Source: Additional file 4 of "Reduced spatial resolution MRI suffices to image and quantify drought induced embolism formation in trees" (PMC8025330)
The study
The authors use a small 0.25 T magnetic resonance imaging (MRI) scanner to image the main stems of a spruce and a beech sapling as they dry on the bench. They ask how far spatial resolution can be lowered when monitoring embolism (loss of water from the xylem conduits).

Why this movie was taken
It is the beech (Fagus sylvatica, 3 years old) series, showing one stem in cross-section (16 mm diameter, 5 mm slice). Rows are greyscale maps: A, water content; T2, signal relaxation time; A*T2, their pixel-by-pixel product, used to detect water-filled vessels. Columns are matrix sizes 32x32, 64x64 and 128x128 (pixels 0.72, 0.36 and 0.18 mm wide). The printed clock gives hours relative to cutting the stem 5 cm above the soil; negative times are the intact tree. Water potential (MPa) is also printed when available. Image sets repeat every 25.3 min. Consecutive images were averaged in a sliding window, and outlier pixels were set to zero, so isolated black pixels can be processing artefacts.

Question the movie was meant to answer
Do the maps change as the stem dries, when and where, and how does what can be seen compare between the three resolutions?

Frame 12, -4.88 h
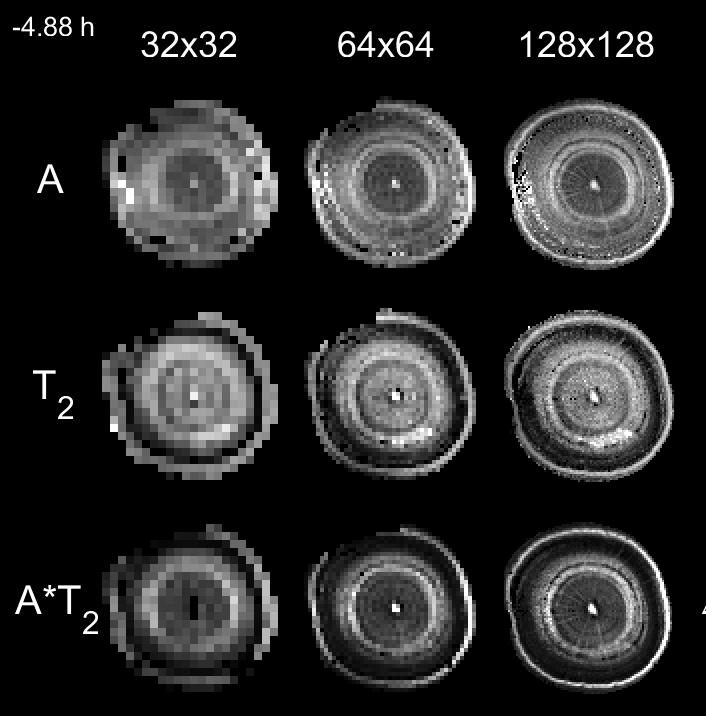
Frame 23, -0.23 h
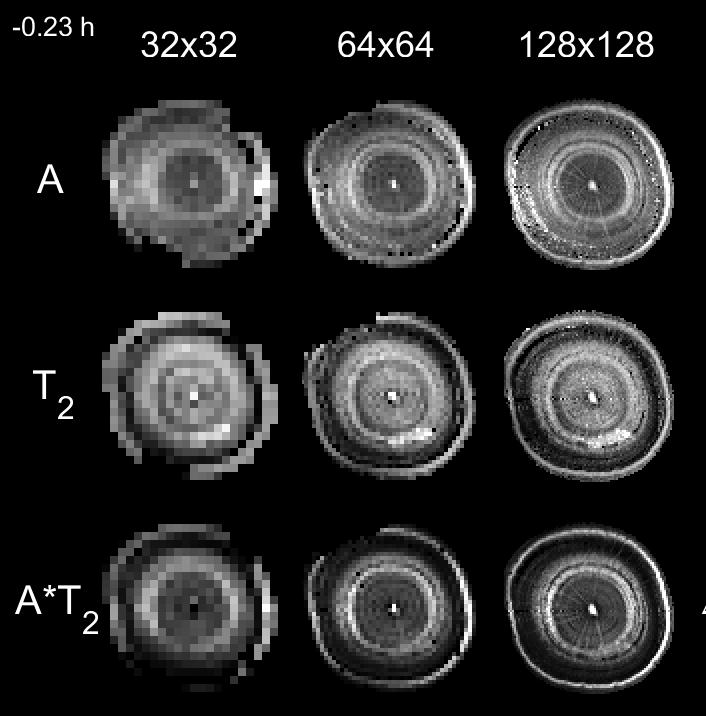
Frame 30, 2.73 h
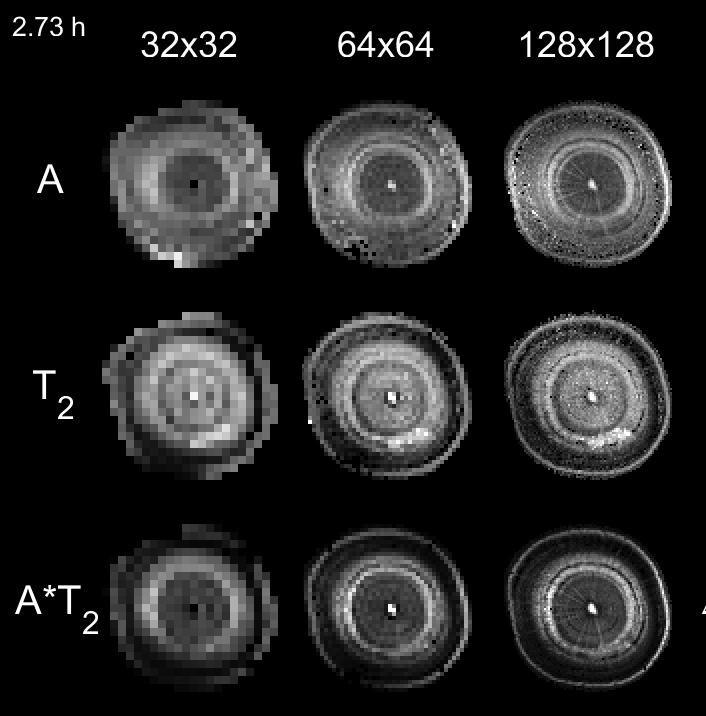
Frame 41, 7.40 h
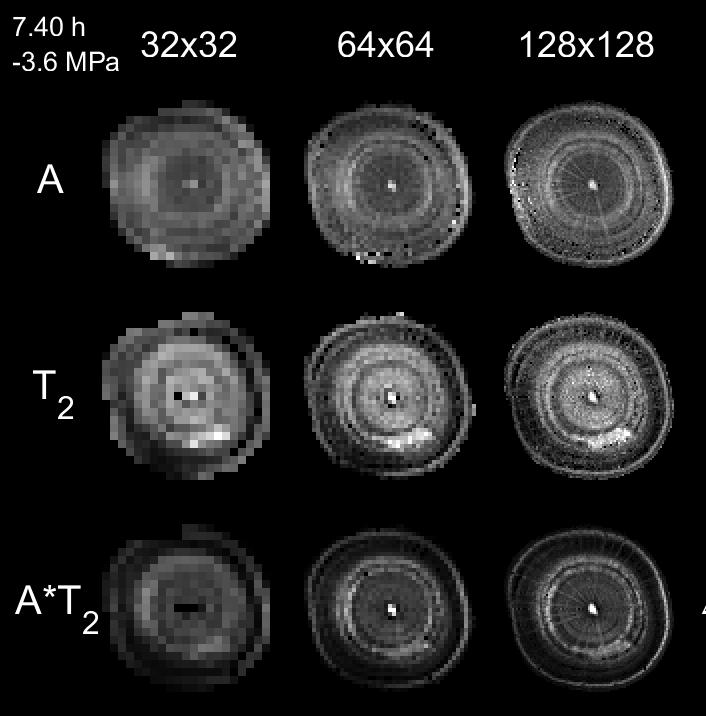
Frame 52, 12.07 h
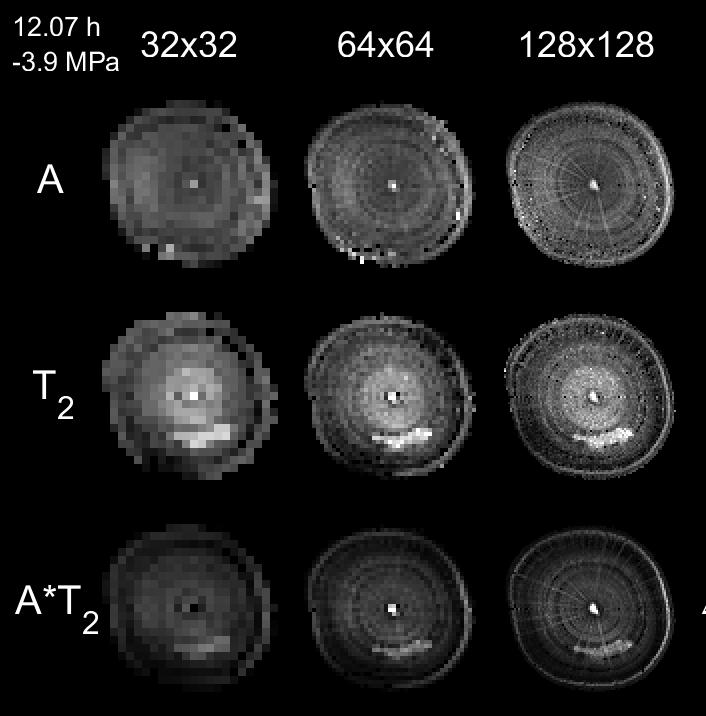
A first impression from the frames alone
The bark rim dims sharply within about 2 h of cutting, then slows, before the main vessel bands fade. Frames: the rim is bright at -0.23 h, slightly dimmer at 0.62 h, clearly dimmer at 1.88 h and changes much less over the next images, while the inner bands stay bright until about 4 h. Established: elastic bark cells can buffer xylem tension. Inference: a fast drop followed by a near-plateau, closely following the cut, fits re-equilibration with falling xylem potential better than steady surface evaporation, which should also have acted on the intact stem and continued at a similar rate. Evaporation no longer balanced by supply remains possible. It suggests that a rim signal could give early warning ahead of embolism.

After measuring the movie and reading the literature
Bark signal fades hours before the wood's
After a beech sapling is cut, its outer ring (bark, perhaps with cambium) loses about 35-45% of its magnetic-resonance signal within about 2.5 hours and then fades more slowly, some five hours ahead of the water-filled vessels; the single spruce in the companion movie shows the same order.

When a leafy sapling is cut from its roots, its crown must draw on stored water. In 2 of 2 trees here, one beech and one spruce, the bark signal falls before the wood empties. What drives this is untested: no tree had sealed bark, removed leaves, a dendrometer or an uncut control, and the lamp timing relative to the cut is not given.

In beech, the outer ring falls in A*T2 to 0.55-0.65 by about 2.5 h, at 3 of 3 resolutions and in 8 of 8 sectors, then declines 4 to 15 times more slowly. The vessel bands still hold 0.92-0.96. Half-loss is at 1.5-1.9 h for the rim and 6.6-7.0 h for the bands.

The first reader asked for unsmoothed data. The 32x32 series is probably unaveraged. Its A*T2 rejects steady decline but fits a smooth decay as well as a break. "Fast, then slower" is right; "breaks at 2 h" is too strong. Going against a purely fast loss of water, the 32x32 water map alone falls gradually, with only 43% of its 12-16 h loss by 2.5 h, against 62% and 79% at finer resolution. Part of the sharp early drop is therefore a T2 change. Inner-wood A also drifts down somewhat, and the rim peak is 6% lower just before the cut. The order, rim before vessels, survives in A at 3 of 3 resolutions.

In spruce, bark reaches 0.53-0.59 by 3-4 h and is still 0.52-0.62 at 47 h, while xylem stays near 1.0 to about 7 h. The beech rim, by contrast, goes on falling slowly.

The ordinary explanation is best: elastic bark cells give water to the xylem as tension rises, as bark in intact cypress follows xylem potential with a lag of about 2 h. The flat spruce bark argues against unchecked evaporation, but also against bark simply tracking a falling potential. Surface drying and a light step remain open.

The paper's Fig. 3b and Additional file 2 show the rim dimming without comment. By eye, the 128x128 row of Fig. 3b looks about 3 h late, and printed potentials differ similarly, so no potential should be attached to the drop. Additional file 1, well-watered images by its caption, was not opened.

The nearest paper opened reports the opposite order in beech under slow pot drought. Drying rate and method differ, so this is a contrast to test, not a contradiction. An early-warning use is unproven: the rim may only signal lost supply.

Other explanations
1. Surface drying of bark no longer resupplied, about 15% as main cause. For: outermost tissue; a drying front can limit itself; beech keeps falling slowly. Against: near-flat before the cut; flat to 47 h in spruce. Not excluded.
2. Light or temperature step at the cut, about 15% as main cause. For: 12 h day/night cycle, lamp timing relative to the cut not given; small bumps near 0 h (beech inner-wood and vessel T2 up to about 1.07, spruce xylem A up to about 1.1); slight pre-cut decline of the rim. Against: no nightly recovery; inner tissue does not follow the rim. If lights-on started transpiration, the route is still xylem tension.
3. Artefact (averaging, registration, outlier filter, gain, partial volume), about 5%. For: frames 28 and 38 blurred; quadrant jitter; some A drift in inner wood; shrinkage lowers rim A by partial volume. Against: A*T2 drop at 3 of 3 resolutions, T2 falls too, both trees.

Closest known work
Nearest opened: PMC12583245 (Salomon 2025), beech saplings of about the same diameter under slow pot drought. Same: timing of elastic stem dehydration against embolism. Differs: dendrometer and Cavitron, and in beech embolism came second and elastic dehydration third, the opposite order. It also states the classic expectation that elastic cells discharge before embolised conduits.
PMC10168075 (opened; Epron 2021): intact hinoki cypress, inner bark thickness lags xylem potential by a median 2 h. Same mechanism and time scale; no cut, embolism or MRI.
PMC4737071 (opened; Charrier 2015): walnut, bark shrinkage by dendrometer and micro-CT with MRI, driven by freezing.
Abstracts only: PMC6849533, PMC10525319, PMC4858708 and PMC8721219. Knipfer 2019 (PMC6446773) was not available; Meixner 2020, the methods predecessor, was not found.
Left as new: an image series of one beech and one spruce in which the bark signal falls before embolism during fast drying. The mechanism and expected order are known.

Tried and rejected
Averaging as cause: not supported, 32x32 A*T2 shows the drop. Gain drift as sole cause: rejected for T2; some A drift exists in the inner wood. Whole-stem registration shift: median xylem shift 0. One-sided loss: rejected, 8 of 8 sectors. Constant decline: rejected for A*T2 at 3 of 3 resolutions. Break at 2 h: not established, exponential equal at 32x32 (two-slope preferred only at 128 and for 64 A, which are averaged). Bark stopping in both trees: rejected for beech. Clock error of ~3 h raised by Fig. 3b: its 64x64 row, Fig. 3d and the 9 h of pre-cut scanning favour the movie clock; potential timing unresolved. No curve models were fitted to spruce. Bias of the vulnerability curves by rim pixels was not measured.

